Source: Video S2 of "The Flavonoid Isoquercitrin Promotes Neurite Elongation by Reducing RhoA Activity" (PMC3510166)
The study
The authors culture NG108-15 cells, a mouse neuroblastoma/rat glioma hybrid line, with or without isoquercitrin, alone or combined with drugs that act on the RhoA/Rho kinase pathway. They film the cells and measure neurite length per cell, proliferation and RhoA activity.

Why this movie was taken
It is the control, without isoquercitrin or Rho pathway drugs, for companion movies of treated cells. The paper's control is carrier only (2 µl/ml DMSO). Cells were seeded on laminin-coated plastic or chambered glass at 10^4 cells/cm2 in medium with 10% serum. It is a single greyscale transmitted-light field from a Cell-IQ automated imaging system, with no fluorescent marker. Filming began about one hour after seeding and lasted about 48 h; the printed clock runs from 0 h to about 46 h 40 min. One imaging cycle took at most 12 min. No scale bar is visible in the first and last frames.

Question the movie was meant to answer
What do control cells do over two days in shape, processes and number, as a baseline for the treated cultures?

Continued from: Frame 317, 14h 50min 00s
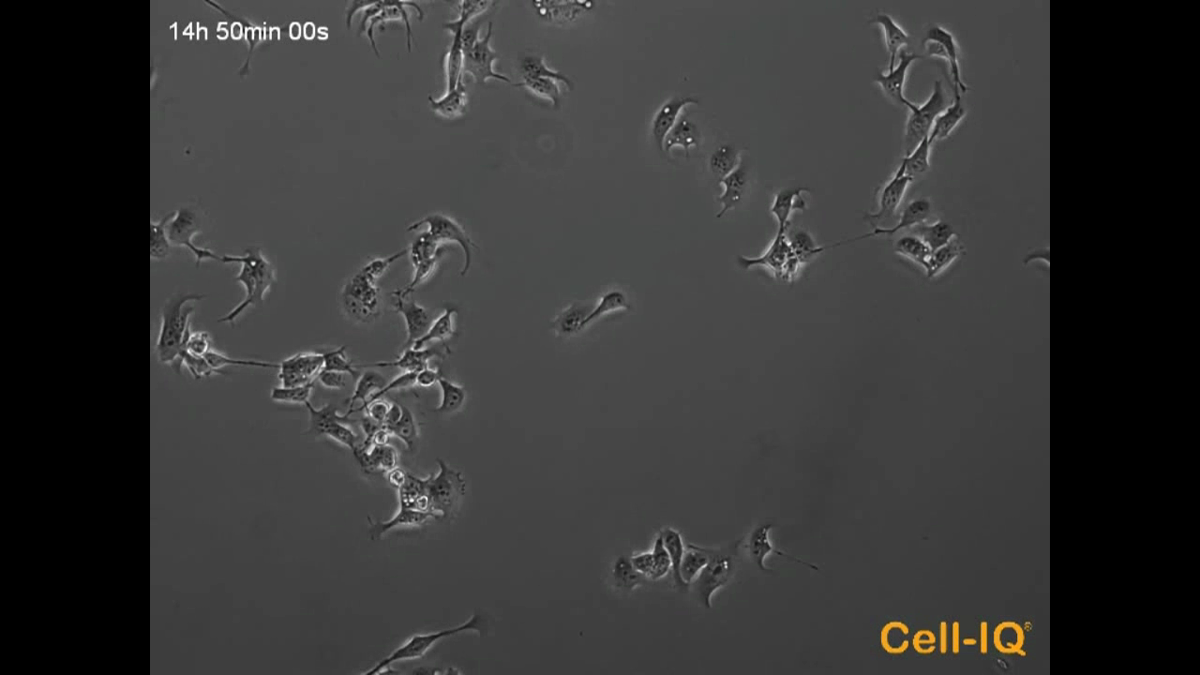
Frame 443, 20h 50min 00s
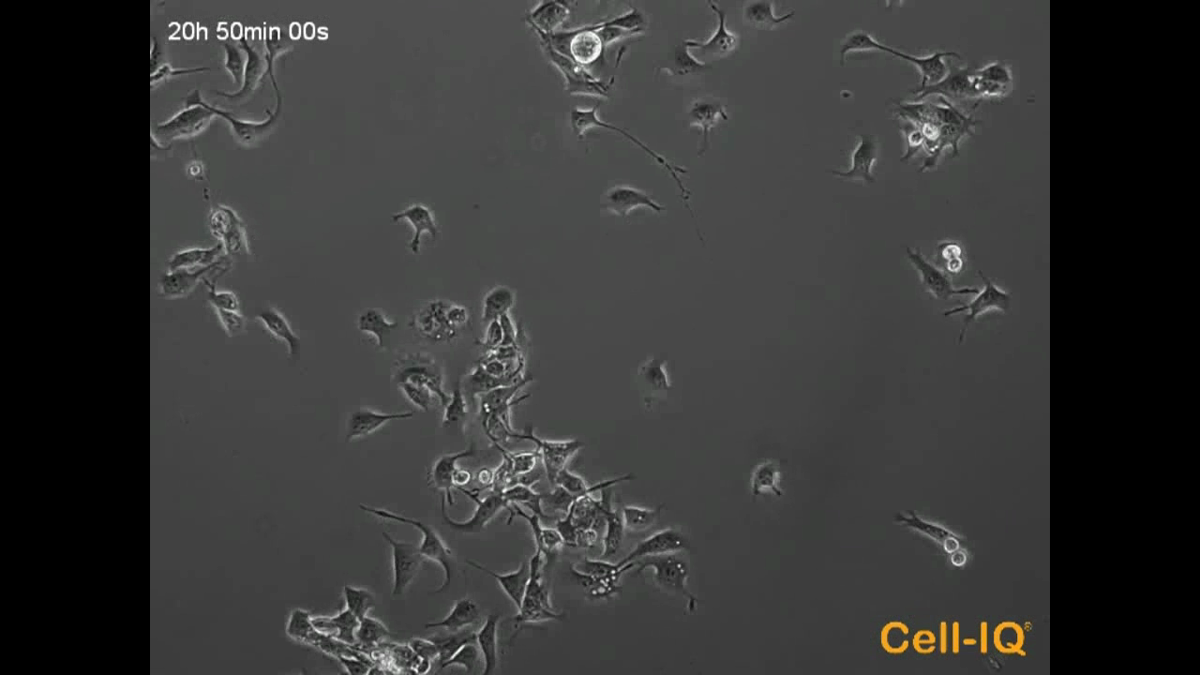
Proliferation and reorganisation of contacts now outpace neurite growth. By 19 h 50 min the left network had stretched down to meet the lower-central group, and the two now form one loose, branching aggregate. On the right, the long chain has broken into small groups and single cells, so contacts remain reversible.

Division adds cells: at the end of the broken right-hand chain one cell rounded into a sphere by 20 h 20 min and is now two-lobed, as expected of cleavage. Crowding from arriving cells also contributes. Other rounding looks different. A bright, spiky cell above the left network stayed bunched from about 15 h 40 min to 17 h 30 min without giving clear daughters, so it may be weakly attached or failing. An unusually large sphere near the upper edge, present since 18 h 20 min, still shows no cleavage. It may be a delayed mitosis, a polyploid hybrid cell or a failing cell.

One upper-central cell now has a beaded, forked process several cell lengths long, absent an hour ago. Its tip has stayed almost in place while the body crawled away since 20 h 20 min, so the process has been drawn out from a held tip more than grown by growth-cone advance.

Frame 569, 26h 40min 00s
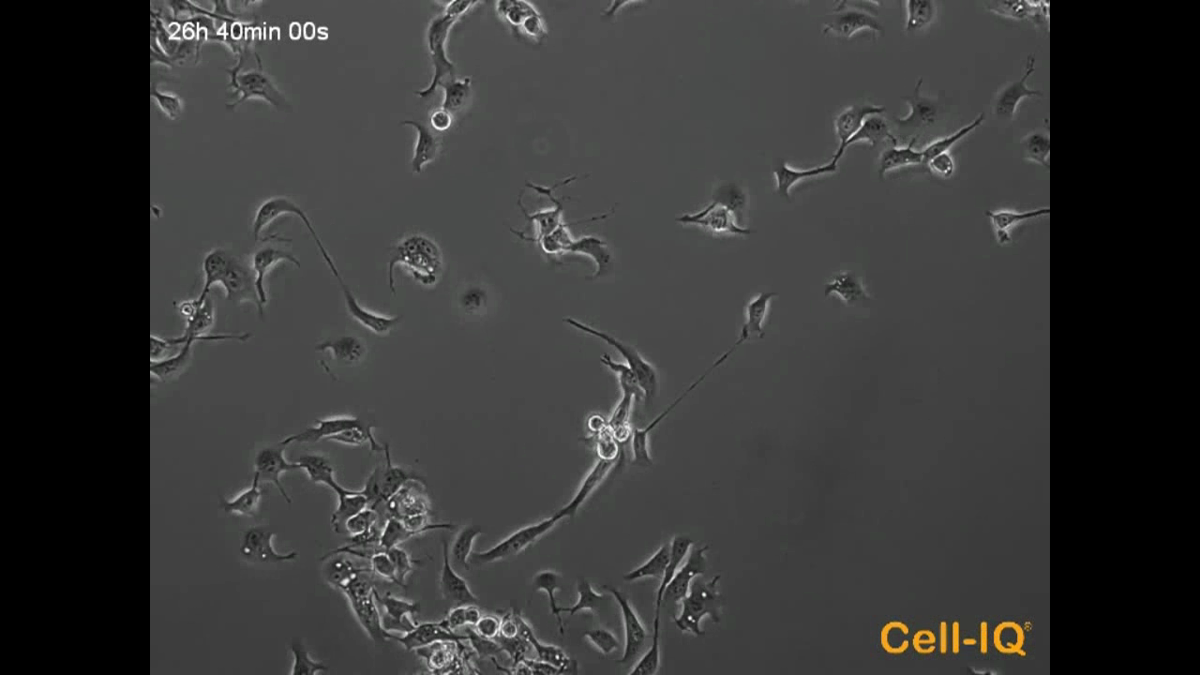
The control cells go on dividing while their contacts break under tension, so more cells does not mean a steadily denser network. Right of centre, one cell rounded into a lone sphere by 22 h 50 min, became a bright pair by 23 h 40 min and respread by 24 h 40 min: a division that can be followed through to separation. The two daughters stayed joined at 25 h 20 min, then crawled apart, and the bridge between them thinned into a thread that lengthened until one daughter reached the central group. That shows a retained contact drawn out by crawling, although some process growth may add to it.

The central aggregate tightened by 21 h 50 min, held many rounded cells around 24 h, then split; its right arm is now a thin, curved chain around a cluster of spheres. Two touching cells at left also separated in under an hour, leaving a long thread.

The forked process had broken from its cell by about 21 h 40 min, leaving only a short-lived remnant, so it was temporary. The oversized sphere reached the upper edge before its fate could be settled.

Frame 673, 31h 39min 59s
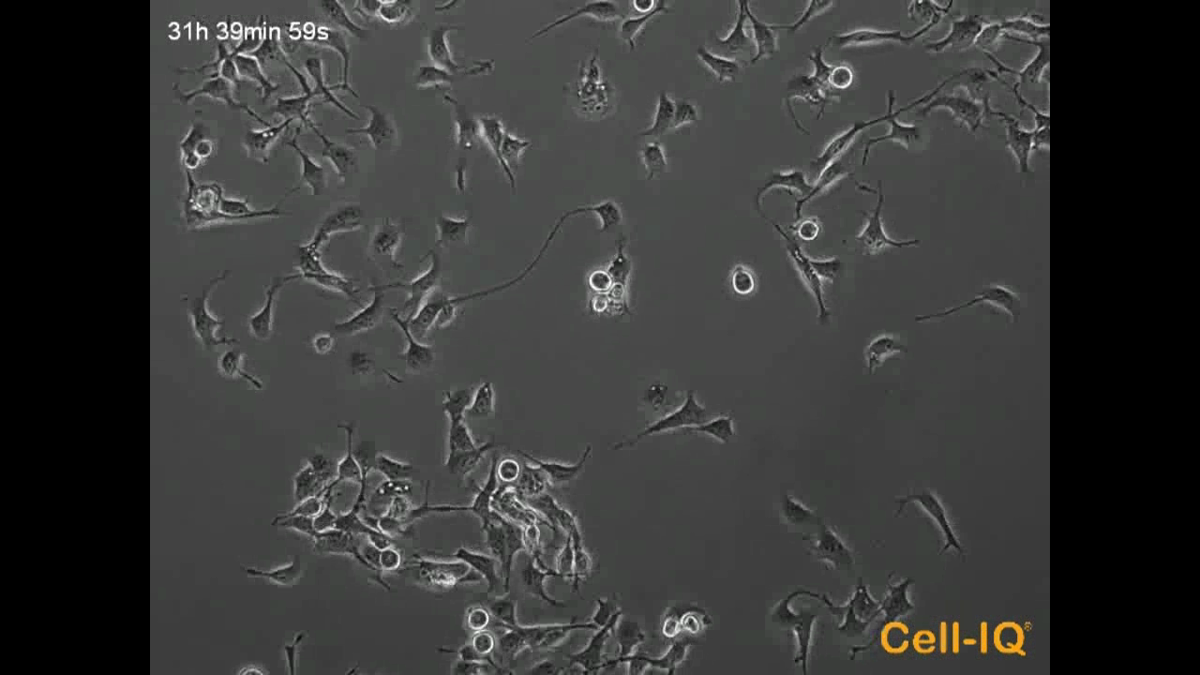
The control cells keep dividing and crawling, so their numbers rise while their arrangements stay temporary. More cells now occupy the field, especially near the upper edge, although immigration may contribute. Two lone spheres, one upper-central and one right of centre, appeared around 29 h and were touching pairs by 29 h 40 min, as expected of mitosis lasting well under an hour. Elsewhere loosened adhesion remains possible where no cleavage is seen.

The curved central chain came apart by 27 h 20 min as its spindle-shaped cells crawled off, leaving a compact knot of spheres; the taut thread between the daughter cells was lost by 27 h 40 min. Many of the knot's cells had flattened again by 29 h 50 min, so rounding there was reversible; division and temporary de-adhesion could both be involved. The lower-left aggregate gathered, then opened into lobes joined by a narrow bridge, probably as traction competed with cell–cell adhesion.

A long, slack process now joins a cell in the left group to a cell above the central spheres. The two were touching at about 31 h and then moved apart, so this is probably another retained contact drawn out by crawling, with some outgrowth from the left-hand cell.

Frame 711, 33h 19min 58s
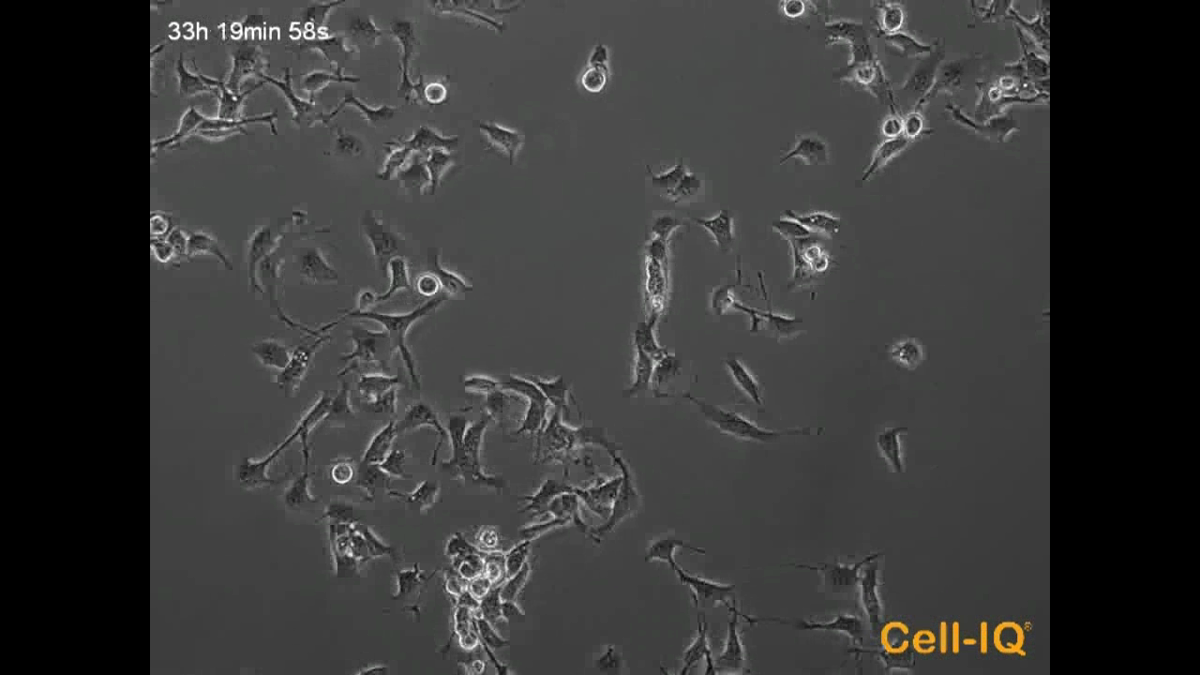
The control cells are dividing unsynchronised and respreading quickly, while the groups they form keep loosening. In the central aggregate, one bright sphere became a touching pair within 10 min and was flattening by 32 h 10 min. The lone sphere right of centre became irregular, then lobed by about 32 h 40 min, and now appears as two separate cells with short processes. The first sequence shows cleavage and the second fits it, each followed by renewed spreading, probably through integrin adhesion and Rac as mitotic contractility falls.

The long curved process broke from the upper cell within 10 min, leaving on the left-group cell a straight stub that lasted about half an hour. Sudden release favours a weakly held link over a stabilised neurite.

The aggregate's cells have crawled apart into open arcs, while spheres remain bunched below. The rounded cluster at centre has stretched into a column, probably by traction from its spreading cells.

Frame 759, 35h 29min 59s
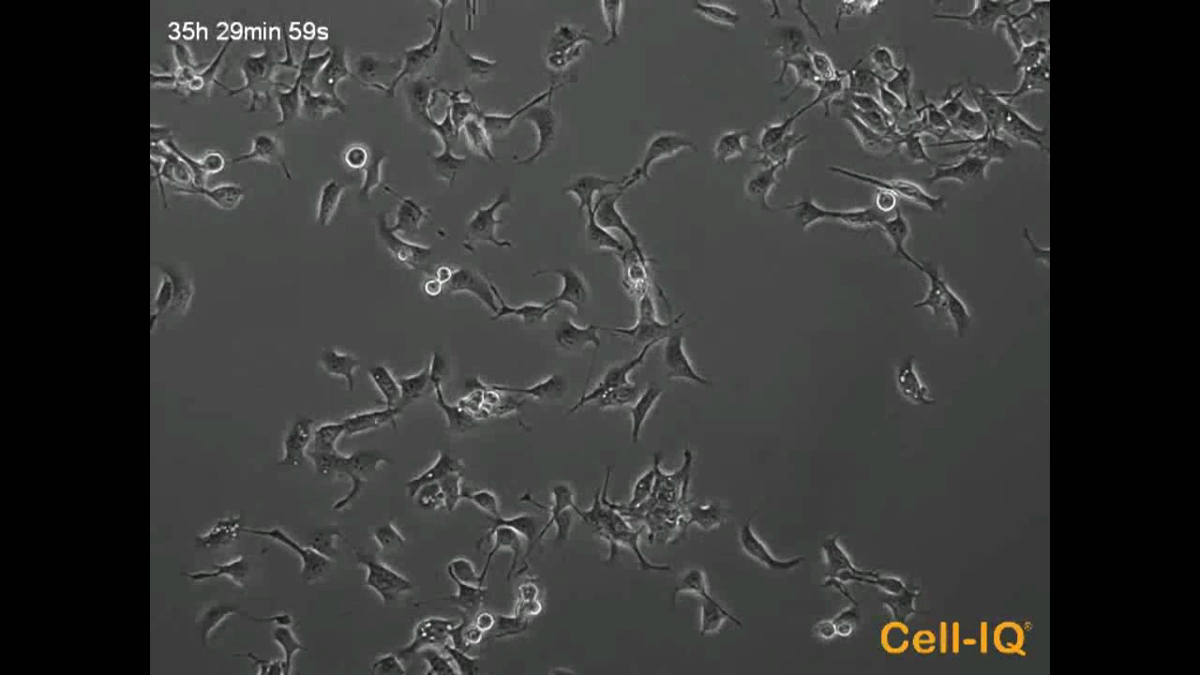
The control cells are dividing asynchronously, and their daughters spread and rejoin groups while those groups keep splitting. Two spheres on the left became touching pairs by 33 h 40 min to 34 h. Another, above the central group, was round from about 34 h 50 min, then pinched into a figure of eight and is now a pair, so this cell took roughly 40 min from rounding to cleavage. The pinching shows the furrow's work; that RhoA drives it here is inferred from other cells.

The open arcs first drew together and touched the rounded column's lower end around 34 h. By 34 h 50 min they had separated into an upper chain and lower groups, one pair bridged by a taut thread that soon ceased to be visible. The right-hand lower group then gathered compactly, as if traction gave way to cell–cell adhesion and contraction. The column has become a chain as cells spread out of it, and much of the lower sphere cluster has opened out. Links still seem to follow movement, with no clear shift to stable neurites.

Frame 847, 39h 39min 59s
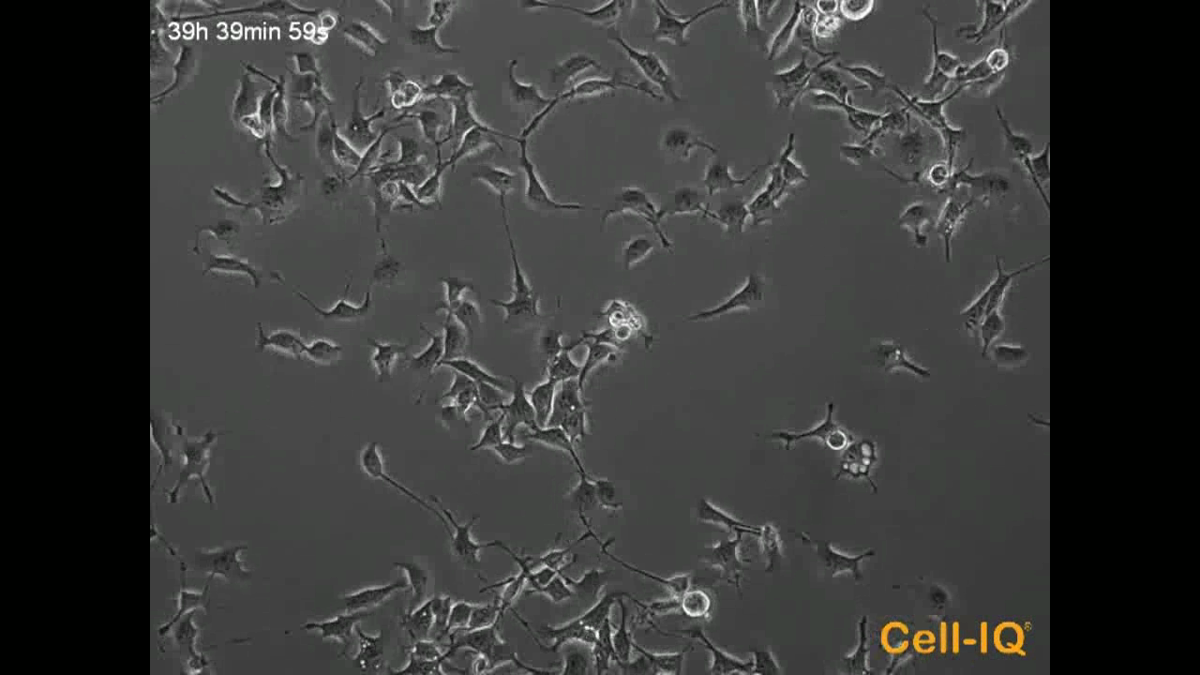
The control cells are still dividing, gathering and pulling apart. The central chain broke up as its cells converged into a compact group by 37 h. That group has since stretched into a Y whose stem reaches the lower network through thin links, probably as traction works against retained contacts.

A lone sphere beside the group at 37 h 40 min was a touching pair by 38 h 20 min, consistent with cleavage. By contrast, what seems to be one bright cluster just above the group has stayed round from about 36 h, much longer than earlier pairs, suggesting poor re-adhesion, repeated division or failing cells. At right, a bubble-filled cell may be stressed or dying.

One cell shows how a long process can form: it left the lower network after 38 h 20 min, trailing a thread that lengthened as its body moved away. The process is now thicker and joins a multi-pointed cell. This favours towing, although cytoplasm or microtubules could be consolidating it. Another long process, at right at 37 h 40 min, was gone 40 min later.

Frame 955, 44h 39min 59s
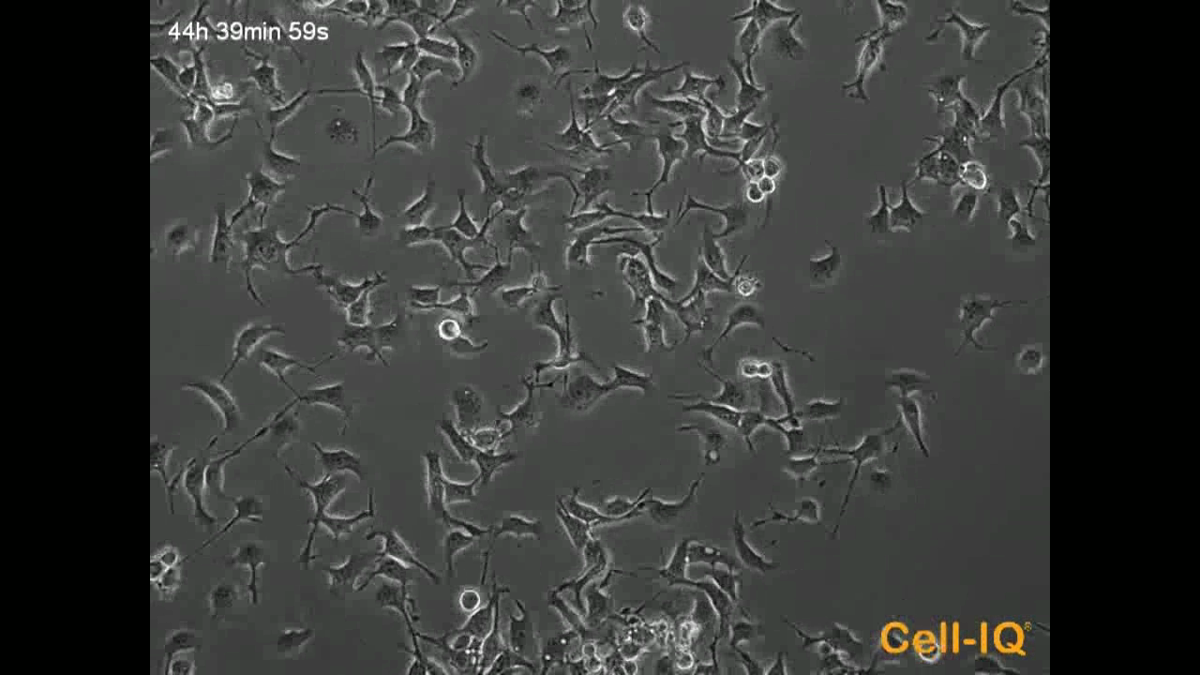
The control cells have broken up their compact groups and spread into a larger, looser population, so proliferation and crawling still dominate over stable neurite growth. The Y-shaped group lost its stem by 40 h 30 min and dispersed within the next hour. Cells then filled the centre, through division, arrival from above and probably both. The persistent bright cluster had largely lost its roundness by 40 h 30 min, which makes poor re-adhesion or division likelier than cell failure.

Mitosis continues: two spheres at upper right of centre lay side by side at 44 h 10 min, and four touching spheres sit there now, so both have probably cleaved; one lower down is now a bright pair. By contrast, the lower-edge aggregate has kept bright, granular, rounded cells since about 41 h, so crowding, weak adhesion or death may contribute there.

One thin, round cell has apparently stayed flat and process-free for four hours, so good spreading alone does not produce neurites. As groups dispersed around 41 h, several straight processes several cell lengths long were present at once, most between two cells; the thread towed out since 38 h 30 min was among them, after more than two hours, but was soon lost. Another, at 42 h 10 min, was lost within 50 min.

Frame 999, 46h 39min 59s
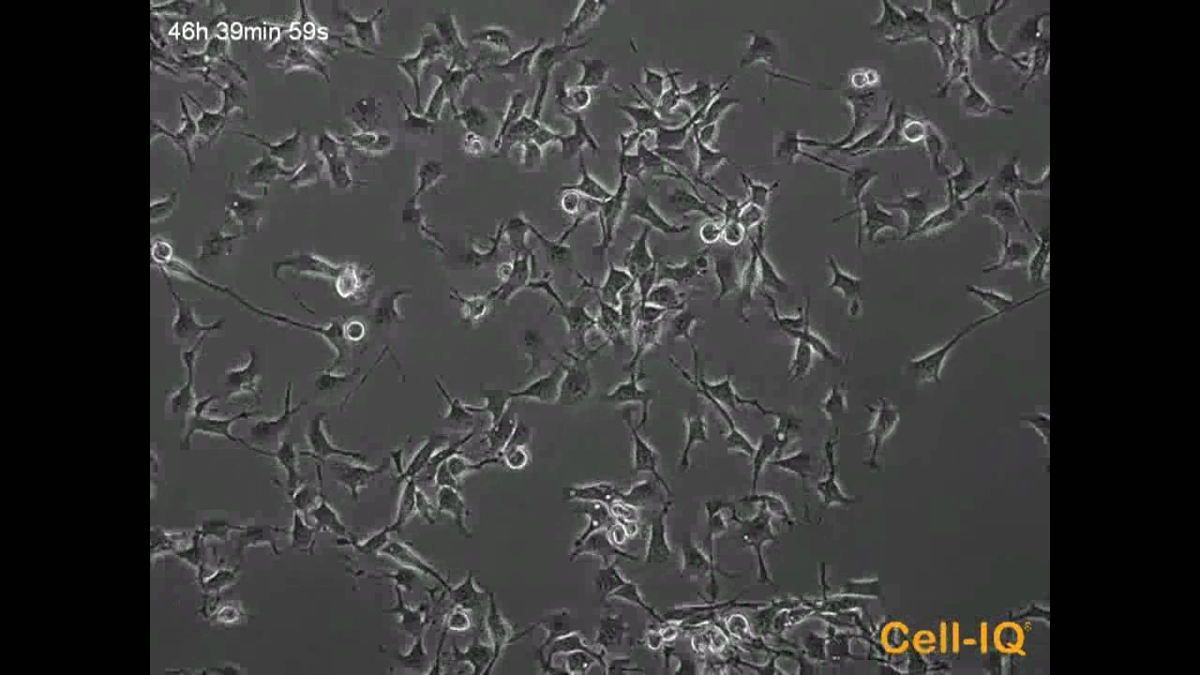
The control cells end the film still dividing and crawling, with no clear switch to stable neurite growth. The four touching spheres had flattened within 20 min, consistent with fast respreading after division. A lone sphere in the upper central group at 46 h 10 min was a touching pair by 46 h 30 min, and another at upper right doubled in the last 10 min, fitting cleavage.

The central cells stretched into long chains, then gathered into a compact, branched cluster by 46 h 30 min, probably as cell–cell adhesion and contraction won over traction. Thin, round cells remain almost process-free, so flattening and neurite growth still look separable.

Long processes do occur: one at the right edge has lasted at least 30 min, and one at left spans several cell lengths, but towing could explain either. The baseline is therefore many more cells, with short points and transient links. Serum-driven RhoA activity would fit that, but this movie cannot measure it.

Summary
NG108-15 cells grip laminin through adhesions, spread by protrusion and pull with actomyosin; in related cells Rac and Cdc42 favour spreading, RhoA and Rho kinase contraction. At 0 h most cells were round and none had a clear neurite. By 30–40 min they were spreading and testing short-lived processes, and by 2 h 40 min most were flat, pointed and crawling. Division was visible from 4 h 40 min, as spheres became touching pairs that respread, and continued to the end. One sequence was followed from sphere (22 h 50 min) through pair (23 h 40 min) to separated daughters (26 h); another pinched into a figure of eight at about 35 h 20 min. Some rounded cells flattened again without dividing, at 3 h 20 min and around 12 h.

Groups repeatedly gathered, stretched and split: chains by 12 h, a loose aggregate by about 20 h, compact knots around 27 h, dispersal after 40 h and a branched cluster by 46 h 30 min. Long processes came and went, often as cells moved apart. Traction, cell–cell adhesion and contraction probably compete throughout, but no molecule was visible.

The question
The movie answers this partly. Shape is clear: cells go from round (0 h) to flat, pointed, spindle-like or multipolar (2 h 40 min onward), rounding again briefly, often around division. Processes are mostly short and temporary. Long ones occur (9–11 h, 20 h 50 min, 31 h 40 min, 41 h, 46 h 40 min) and last from minutes to a few hours, but many are tails or stretched links, and no general shift to stable neurites appears. Number rises severalfold by eye, from a few dozen cells at 0 h to well over a hundred at 46 h 40 min, through division plus some immigration; the area holding cells grew about sevenfold, partly because cells spread. One uncalibrated field gives no neurite length per cell, proliferation rate, RhoA activity or treatment effect.

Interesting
1. Cells make many long processes by moving away from an attachment. Two sister cells drew a thread between them from 25 h 20 min to 27 h 20 min, one cell left a nearly fixed tip after 20 h 20 min, and another trailed a thread after 38 h 30 min. Not all form this way: at 2 h 50 min a process doubled in length from a still body. Neurite measurements could therefore mix growth with motility. I am fairly sure; tracking tips and bodies separately, with tubulin and growth-cone markers, would test it.

2. Groups gather and disperse repeatedly, notably from 31 to 41 h. Cell–cell adhesion and traction may alternate in dominance. The cycles are clear but the cause is a guess; traction-force imaging, cadherin or NCAM blockade and Rho kinase inhibition could separate them.

3. Some thin, round cells stay nearly process-free, one apparently for four hours from about 40 h. Spreading and polarisation may be separable, perhaps through cell-cycle state or ploidy, since hybrid lines vary in chromosome content. I have low confidence in the cause; lineage tracking with a cell-cycle reporter, DNA-content staining and a RhoA/Rac biosensor would test it.

